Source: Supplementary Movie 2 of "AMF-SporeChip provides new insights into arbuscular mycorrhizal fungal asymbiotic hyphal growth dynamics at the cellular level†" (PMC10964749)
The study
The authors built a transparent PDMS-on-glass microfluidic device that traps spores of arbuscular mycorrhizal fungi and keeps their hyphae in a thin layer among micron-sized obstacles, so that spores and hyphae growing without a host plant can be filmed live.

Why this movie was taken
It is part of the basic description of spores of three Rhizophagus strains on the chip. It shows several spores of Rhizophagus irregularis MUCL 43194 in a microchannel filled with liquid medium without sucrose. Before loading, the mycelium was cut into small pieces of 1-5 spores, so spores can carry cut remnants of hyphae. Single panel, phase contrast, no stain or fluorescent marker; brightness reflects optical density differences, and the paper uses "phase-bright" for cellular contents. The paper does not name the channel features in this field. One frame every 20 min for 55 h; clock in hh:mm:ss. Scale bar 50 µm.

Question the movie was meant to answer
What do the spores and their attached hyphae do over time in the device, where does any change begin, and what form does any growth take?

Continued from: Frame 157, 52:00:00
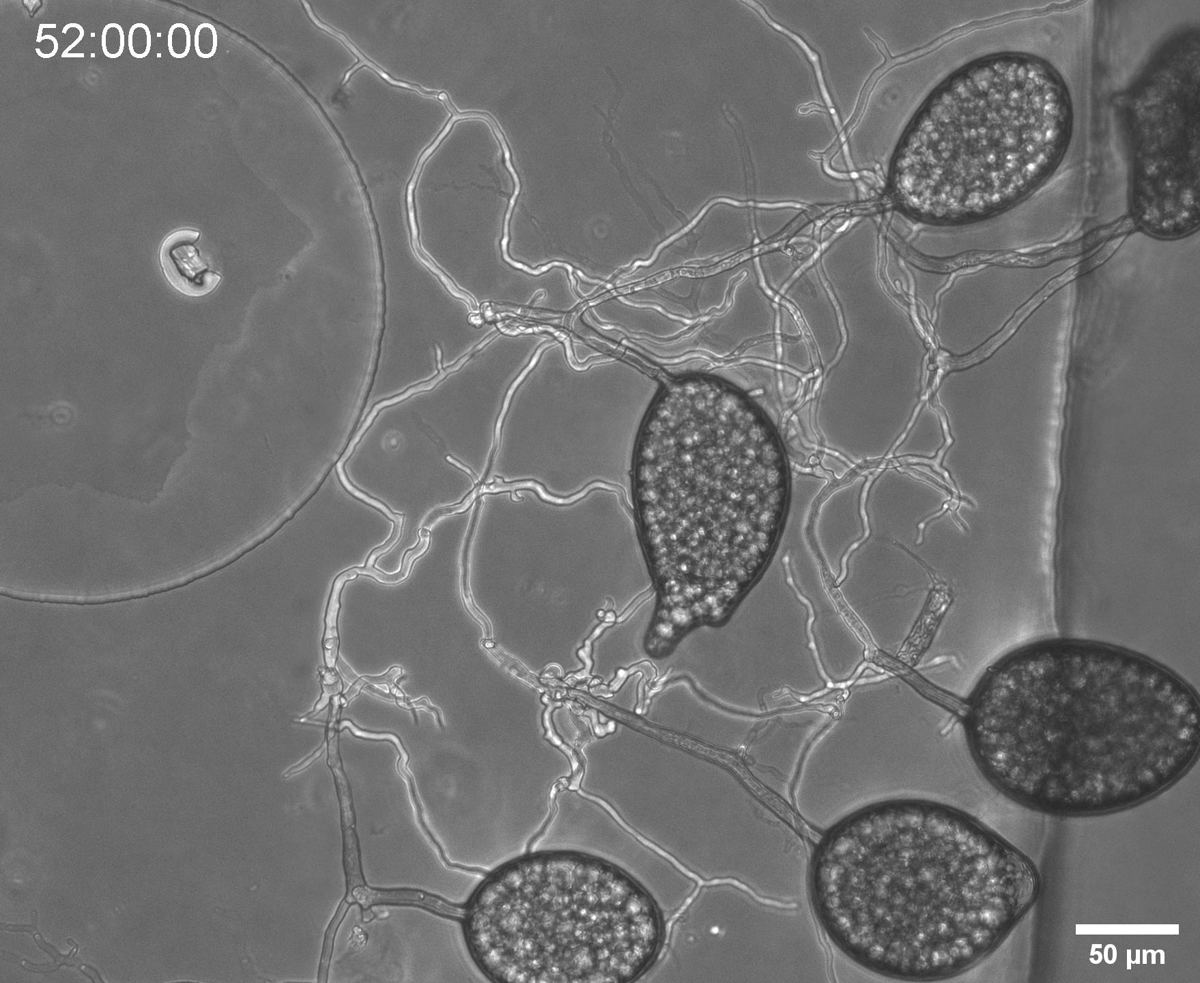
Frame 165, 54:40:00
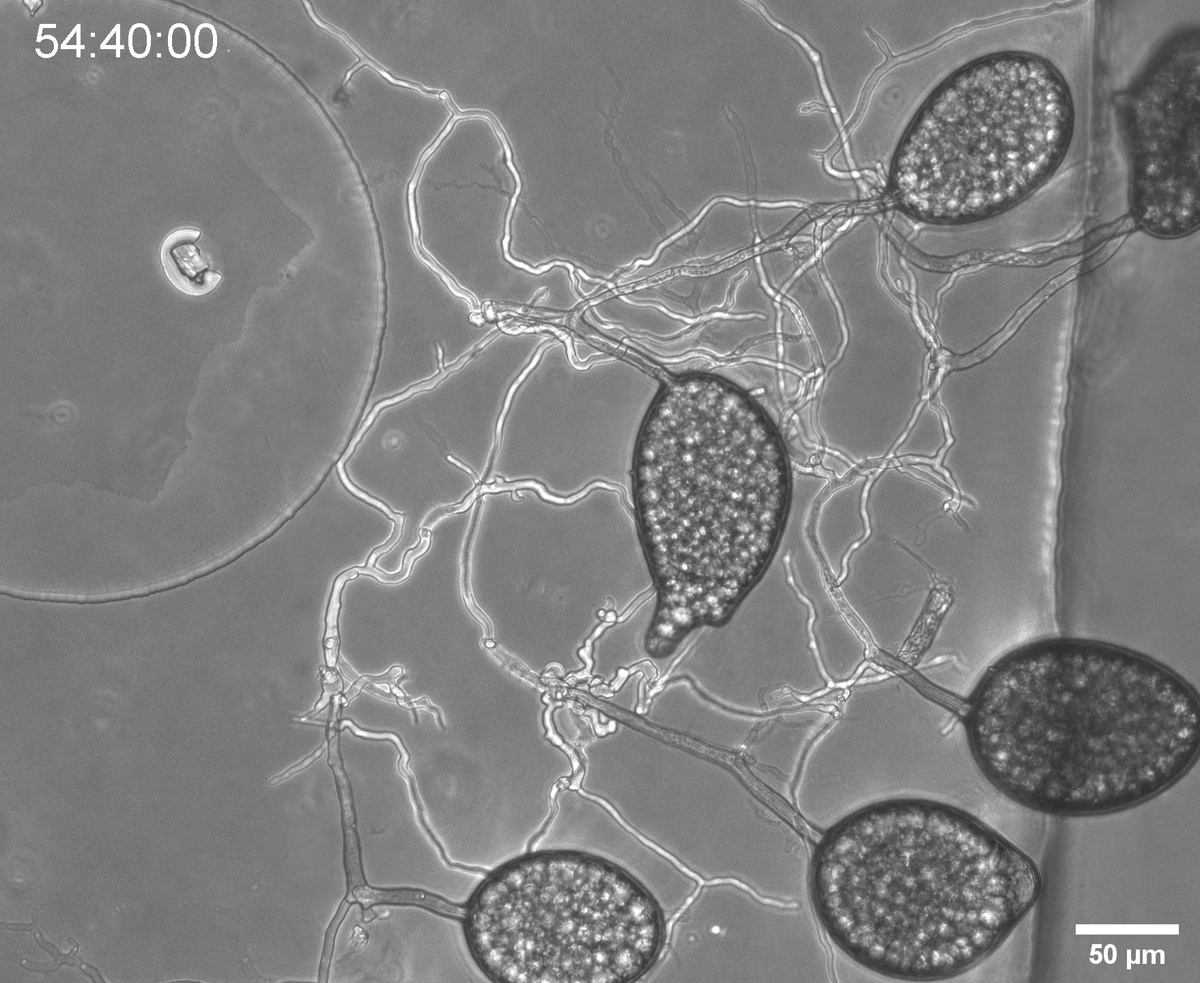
The fungus keeps exploring through young apices set behind its old explorers, even late in a long starvation. The thin, straight hypha from the knobbly cluster extends by about 25 µm, passing the central spore's protrusion to reach that spore's shoulder; overlap hides whether it touches the wall. The hypha from the shared hypha's loop, having crossed the knobbly hypha beside the stalk, adds about 25 µm beyond it, nearly all by 54:00, and then slows. The upturned knobbly tip it crossed holds still. The outgrowth below the lower-left spore's wound gains about 7 µm, confirming that its earlier tiny gain was probably real.

At the end of the edge spore's network, retraction spreads to two prongs. One empties between 52:00 and 52:40, leaving a faint outline beyond a bright globule at its base, and a neighbour darkens by 54:00. A third prong beside them stays bright, so defocus does not explain it. The two earlier emptied branches neither refill nor collapse.

The spores remain packed with globules, so visible reserve still seems ample; the fungus is probably shifting cytoplasm among tips rather than starving.

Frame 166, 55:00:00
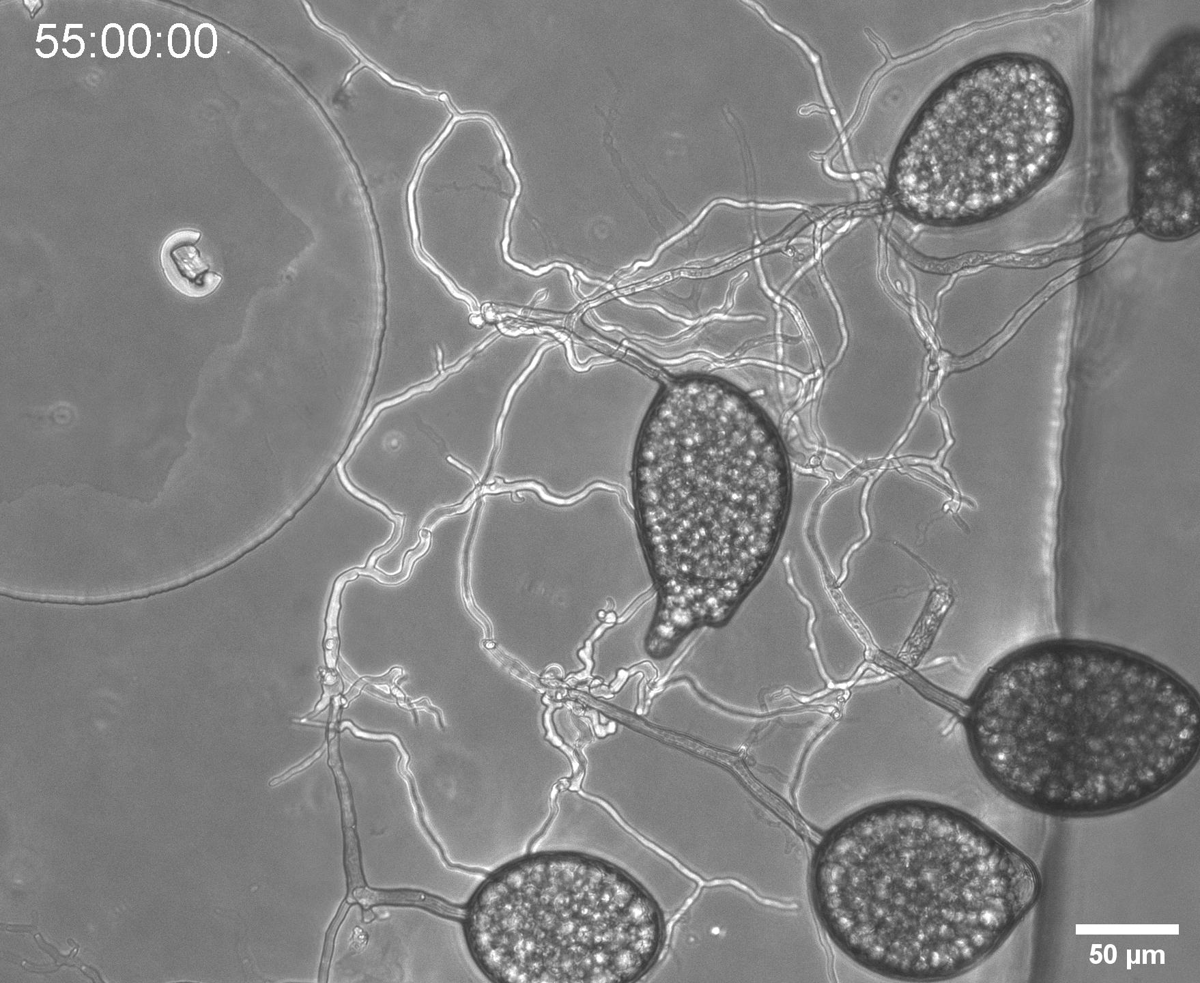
The fungus ends the movie with no measurable advance in these 20 min. Its young apices, including the hypha that crossed the knobbly one beside the central spore's stalk, the thin hypha at that spore's shoulder and the outgrowth below the lower-left spore's wound, hold their places to within about 1 µm. Growth slower than 0.1 µm/min cannot be told from a stop. The retracted branches and the emptied prongs of the edge network stay empty, and the first branch keeps a sharp boundary at its bright base, consistent with a sealed septum that is not resolved here. Small differences in the central spore's globule pattern could be internal movement or refocusing.

After 55 h the spores still look packed with globules, so visible reserves have not run out, although phase contrast would miss a modest loss of lipid. Across the movie, growth arose from existing hyphae and their cut ends, with no clear new opening through a spore wall.

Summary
Each *Rhizophagus* spore is one large, lipid-packed, multinucleate cell that feeds hyphal tips through its old subtending hypha. Without host or sucrose, growth presumably runs on these reserves. The lower edge spore's hypha was already regrowing at the start, at about 0.5 µm/min until about 03:40; its tip nearly stopped from about 04:40, and side branches then wove a network with neighbouring spores. In the central, lower-left and lower spores, bright contents first cleared along the old hypha from spore to wound, at roughly 0.1-0.2 µm/min, ending by about 08:20 to 13:20. Their cut ends then regrew, from about 13:20, 14:20 and 20:00. From 27:20 to 45:20 these fragments sent out explorers that paused, restarted, bent around obstacles, and crossed or stopped at other hyphae. Later growth came from fewer, mostly slower young apices (about 0.1-0.35 µm/min), almost to the end. Two stalled branches lost their contents at 45:00-45:40 and about 48:40-49:20, and two short prongs by 54:00, leaving standing wall outlines. The spores still looked full at 55:00, although phase contrast would miss modest lipid loss.

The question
The spores stay in place and look full, while their attached hyphae regrow. Change begins in old subtending hyphae: their contents move toward the wound, and then several new apices open at or behind the cut end. There is no clear new opening through a spore wall, and the central spore's protrusion stays unchanged. Growth takes the form of curving, tip-extending hyphae with repeated side branching, pauses, local retraction and a linked-looking network. The movie answers where and in what form clearly: compare 00:00, 10:40 and 17:40 for discharge and first buds, 24:40, 38:20 and 43:40 for growth, and 45:40 and 51:40 for retraction. It answers only partly whether contacts are fusions, since shared cytoplasm is not directly visible, and some hyphae leave the field.

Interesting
1. Directed discharge precedes regrowth in all three initially idle fragments, but the gap between them ranges from about 1 h to 8 h or more. Clearing old contents may free the wound for a new apex. The order is clear, the cause a guess; label lipid, nuclei and apical vesicles, and laser-cut many hyphae at known times.

2. Stalled branches empty from tip to base within an hour, about 1 µm/min in the upright branch, while young apices grow elsewhere and spores stay full. Cytoplasm may be reallocated locally rather than withdrawn through starvation. I am confident of the emptying, but not of the transfer; track lipid and nuclei, and stain walls for septa.

3. A tip can rest on another hypha for hours and then grow on: the upright tip waited about 6.5 h on the shared hypha. Attempted fusion, a weakened apex or a blocked path could each explain this. The wait is clear, its cause unknown; test continuity during the wait by dye transfer or photobleaching.

